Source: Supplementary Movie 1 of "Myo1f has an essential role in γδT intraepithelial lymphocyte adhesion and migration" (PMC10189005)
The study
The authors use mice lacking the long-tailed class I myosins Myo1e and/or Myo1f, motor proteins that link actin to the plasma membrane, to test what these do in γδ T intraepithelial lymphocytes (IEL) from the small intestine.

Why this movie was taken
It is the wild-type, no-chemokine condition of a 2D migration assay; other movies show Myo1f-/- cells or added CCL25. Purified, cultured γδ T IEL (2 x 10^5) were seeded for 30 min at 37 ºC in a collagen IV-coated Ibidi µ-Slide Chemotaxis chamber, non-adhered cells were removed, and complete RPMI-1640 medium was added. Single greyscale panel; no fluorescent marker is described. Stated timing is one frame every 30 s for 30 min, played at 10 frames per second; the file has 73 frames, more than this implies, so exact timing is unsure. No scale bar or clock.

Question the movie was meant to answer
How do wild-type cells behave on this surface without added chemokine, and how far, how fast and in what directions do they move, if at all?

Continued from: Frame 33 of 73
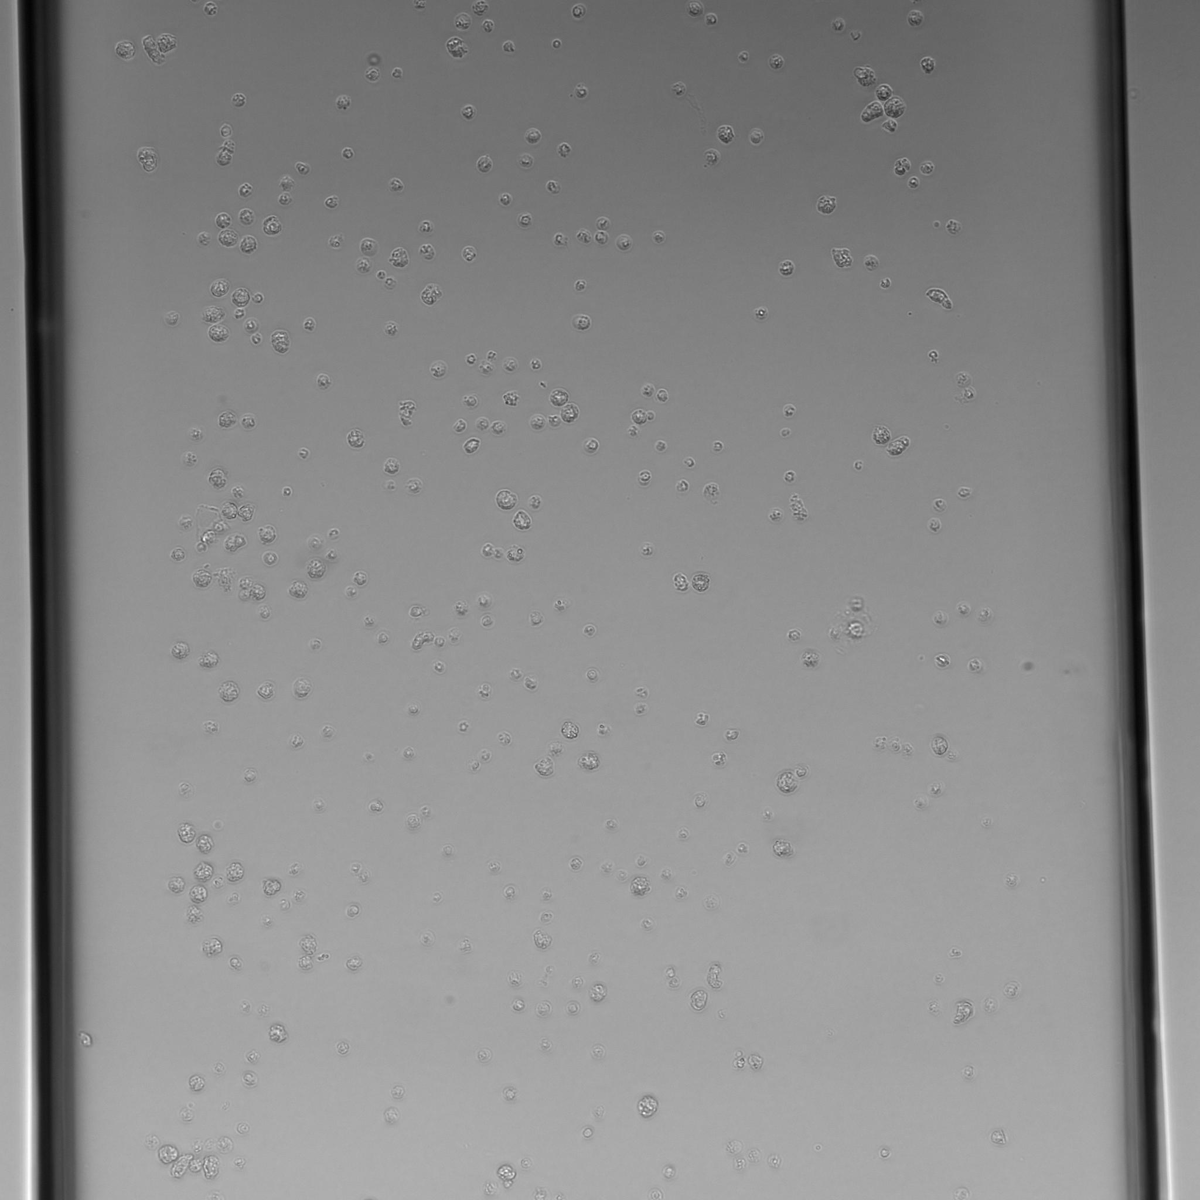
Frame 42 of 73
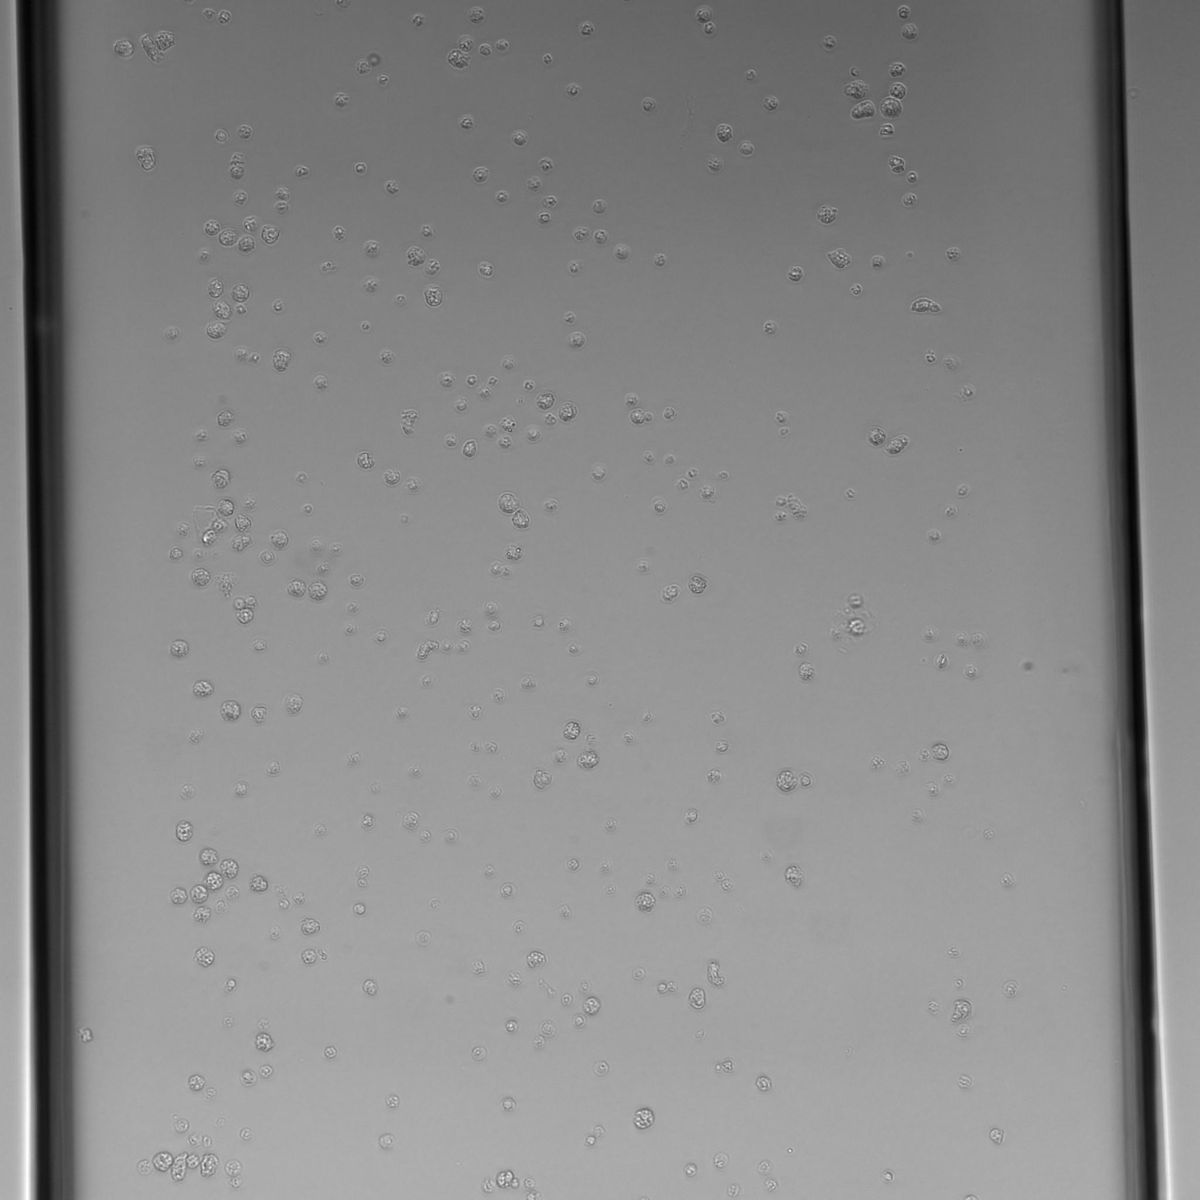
A few lymphocytes now move against the shared drift, but not further than loose cells wander by chance. In a touching pair near one wall, one cell pulls away diagonally by nearly one large-cell diameter, opposite to most neighbours, while its partner stays almost fixed. Simple drift cannot explain that. Actin-driven traction on collagen IV is possible, but thermal wandering is enough: sideways shifts of half a diameter or more, toward either wall, are common among loose cells, and only a handful of more than two hundred followed cells clearly go backward. No uropod is resolved.

The elongated cell near the far wall continues sideways by a little under half its length, now also advancing slightly along the drift, as its long axis swings across the channel. Slow crawling remains possible, but so does a tumbling doublet.

The compact rosette opens into two loose columns, so its members were not firmly bound. A group near the opposite wall tightens, as outer cells edge inward with little drift. Contacts seem to form and break readily, while most cells remain round and either drift, now at well under half the opening pace, or hold.

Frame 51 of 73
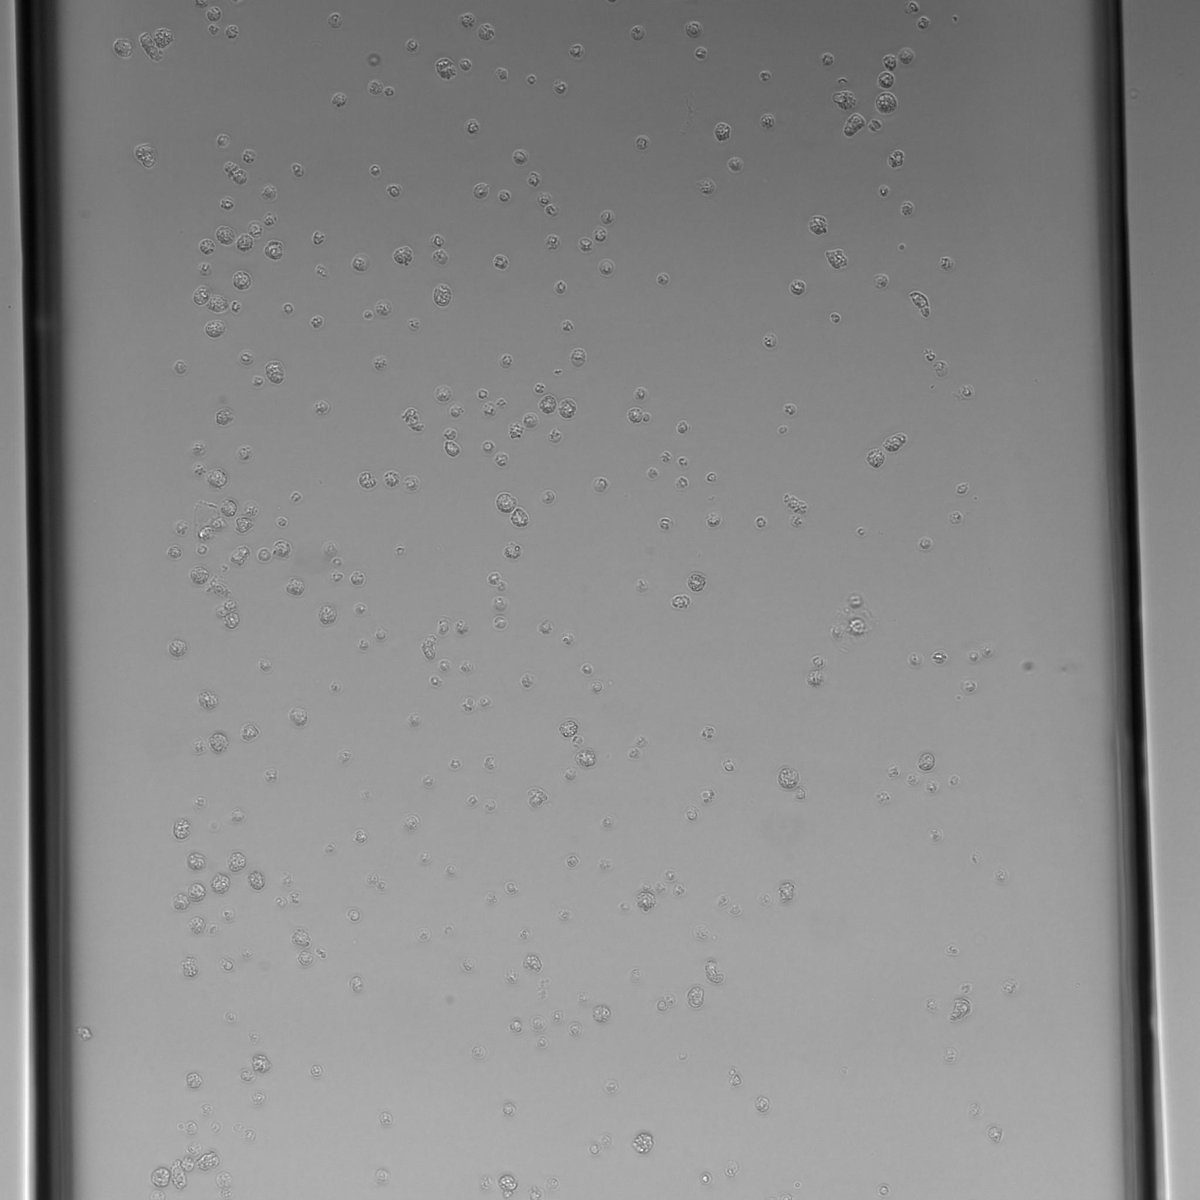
The lymphocytes mostly continue their slowing shared drift, and the departures from it look brief and random rather than like sustained crawling. The fastest loose cells advance by about one and a half large-cell diameters, while nearly half of the large cells stay fixed.

One large cell near the far wall, with small cells beside it, first moves with the drift, pauses, then backs up by nearly half its diameter while moving sideways. A nearby held cell stays still, so a stage shift cannot explain this. Active traction, probably from actin coupled to integrins, could cause the reversal, but so could rolling against its small neighbours or ordinary wandering of a loose cell.

The elongated cell I called a possible crawler instead swings its long axis back toward the channel direction with little displacement, so that reading weakens: it may be pivoting on a local adhesion or tumbling. A touching pair also swivels as one partner moves with the drift and the other holds. Loose clusters keep rearranging, consistent with brief, uneven contacts. No distinct uropods are resolved, so sustained migration remains unproven.

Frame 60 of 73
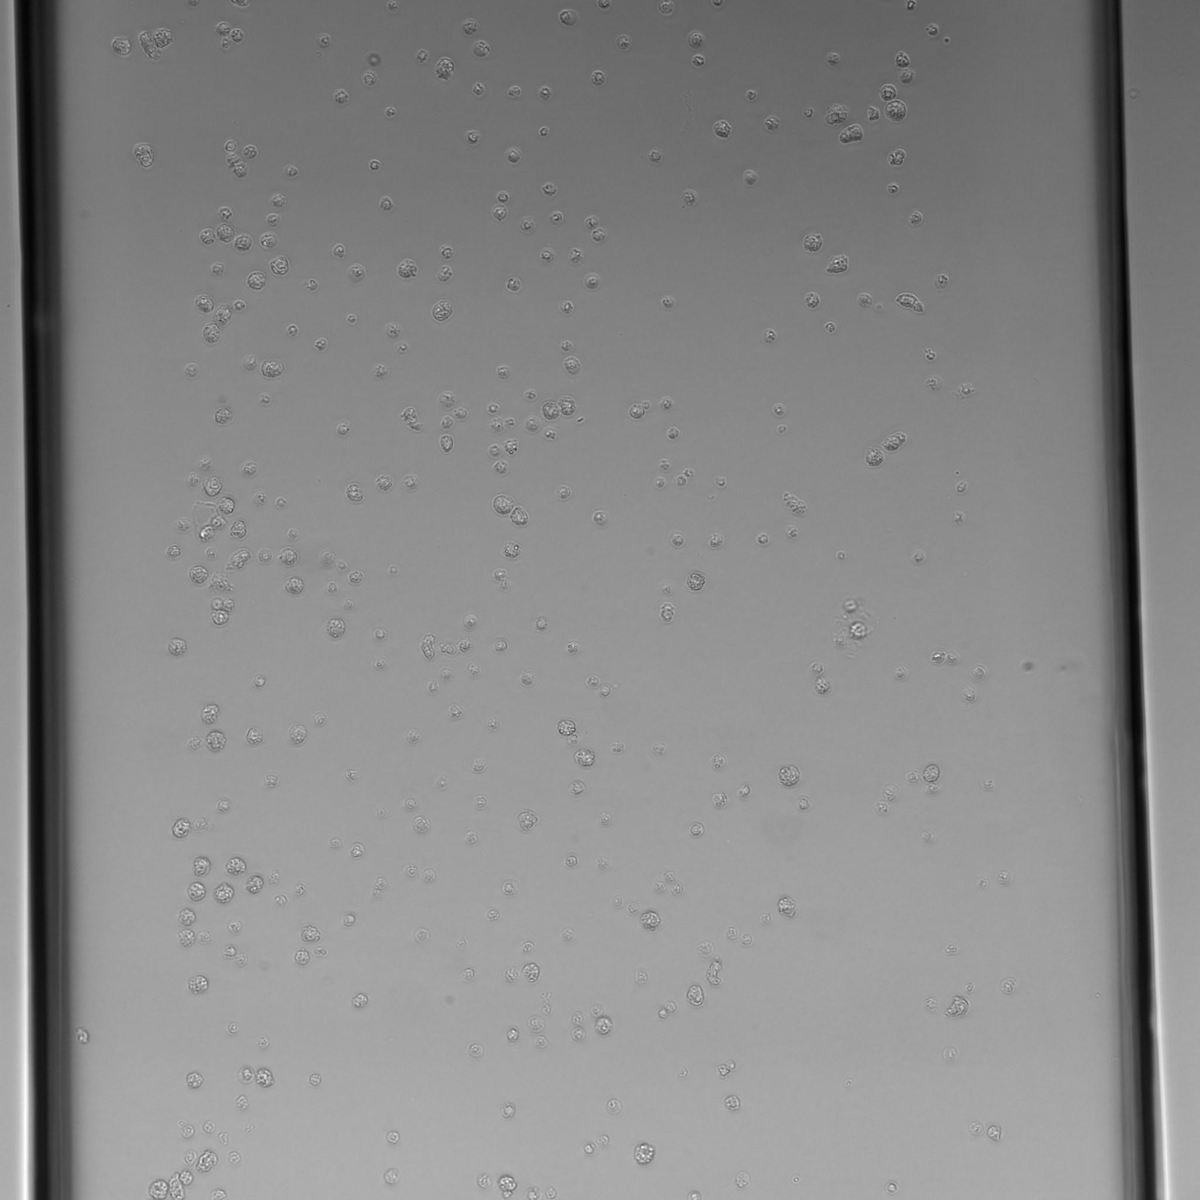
The lymphocytes continue as drifting and held fractions, with the drift now down to about a quarter of its opening pace, and no sustained crawler emerges from the earlier candidates. Several large cells advance with the shared heading by up to about one diameter, while nearly half scarcely move, so differences in grip have lasted through most of the recording.

The elongated cell near one wall swings across the channel again and then partly back. One end stays almost in place while the other sweeps through an arc, which fits pivoting on a local adhesion, possibly integrin-mediated, or tumbling in place better than forward crawling. In the loose arc near the opposite wall, one member hardly moves while neighbours slip past to line up below it. In mid-channel, one cell leaves its held partner diagonally, by about a diameter, so that contact is easily broken.

A granular cell beyond the arc shifts sideways and slightly against the drift, by about half a diameter. Weak crawling could do that, but so could rolling against its neighbour or chance wandering, which moves other loose cells as far. No clear uropod appears.

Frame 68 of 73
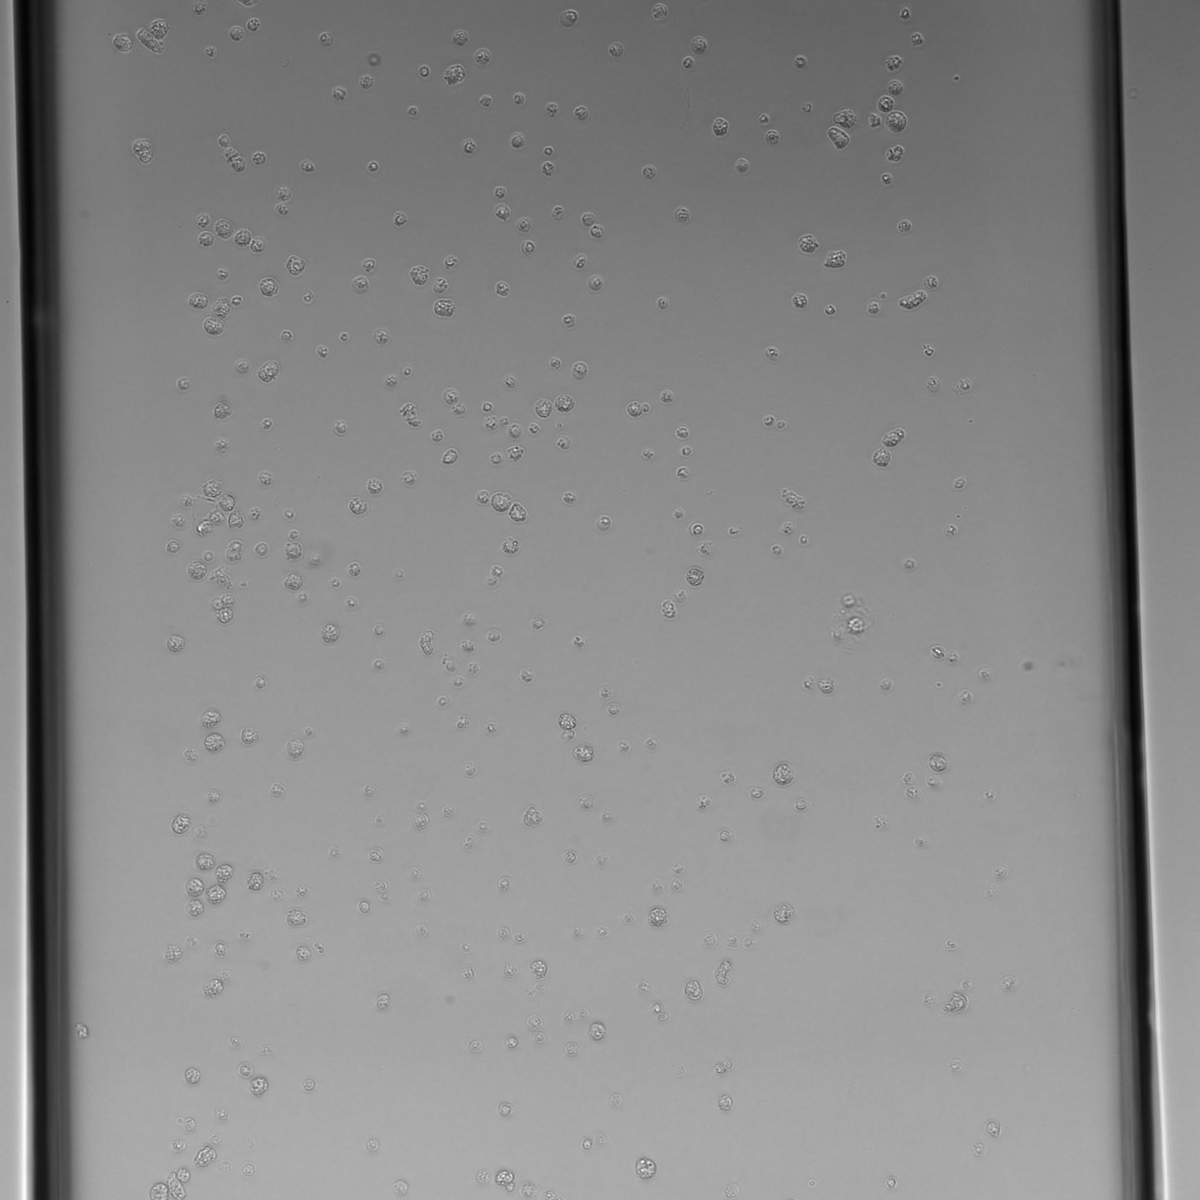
The lymphocytes still share a heading, but it has become weak: more than half of the small cells and about a third of the large ones still move with the drift, against fewer than one in ten going back, once a slight stage shift in the opposite direction is subtracted. As the drift fades, undirected shifts of similar size show through more clearly. This fits slackening flow plus random wandering of loose cells; weak undirected crawling could add to it but is not needed.

In the arc, one large cell moves gradually toward the wall and into the gap, leaving an outer neighbour that barely moves. The group tightens into a small cluster, so its opening was reversible. Just below, a granular cell separates diagonally, against the drift, from a nearly fixed companion by about one diameter. Traction through integrins is a reasonable guess for both, though rolling or wandering is not excluded.

The elongated cell tilts across the channel the opposite way with little net travel, again favouring pivoting or tumbling. Touching pairs nearby also swivel. With most cells still round and no uropods resolved, sustained migration without chemokine remains undemonstrated.

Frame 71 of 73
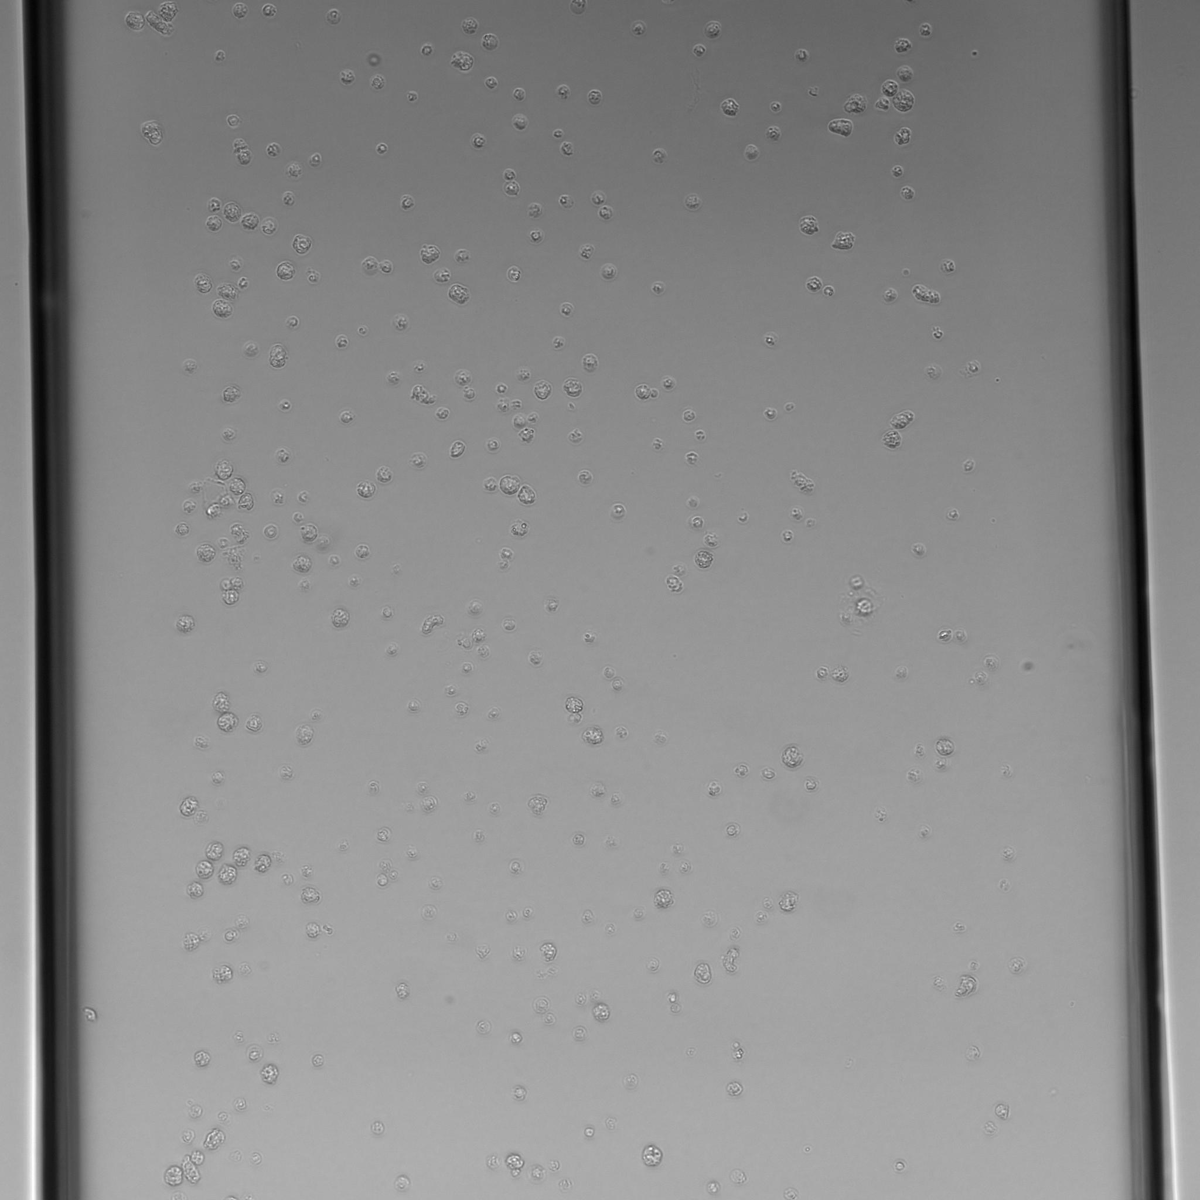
The lymphocytes show one abrupt apparent jump together, but the channel walls make it too, so it is a stage shift rather than drift or crawling. It runs mainly against the drift, so it hides rather than creates the shared heading; with it subtracted, a faint residual drift remains.

Relative to the walls, most large cells are held, staying within a fraction of their diameter, while many small ones still shift by short, uncoordinated steps. In the arc, one cell edges about half a diameter outward, toward a fixed outer neighbour, loosening the cluster that had just tightened. Just above, two large cells close up until they touch. Near the far wall, a large pear-shaped cell slips away from its cluster toward mid-channel by over half a large-cell diameter without an obvious change of shape. Below, a single cell moves diagonally by nearly one of its own diameters, mostly in one early step, with no neighbour close enough to roll against. Brief integrin–actin traction could cause these moves, but wandering of loose cells is a simpler cause for the single cell.

Cells remain round or keep a fixed outline and no uropods are resolved, so wild-type cells without chemokine show little sustained or directed migration here.

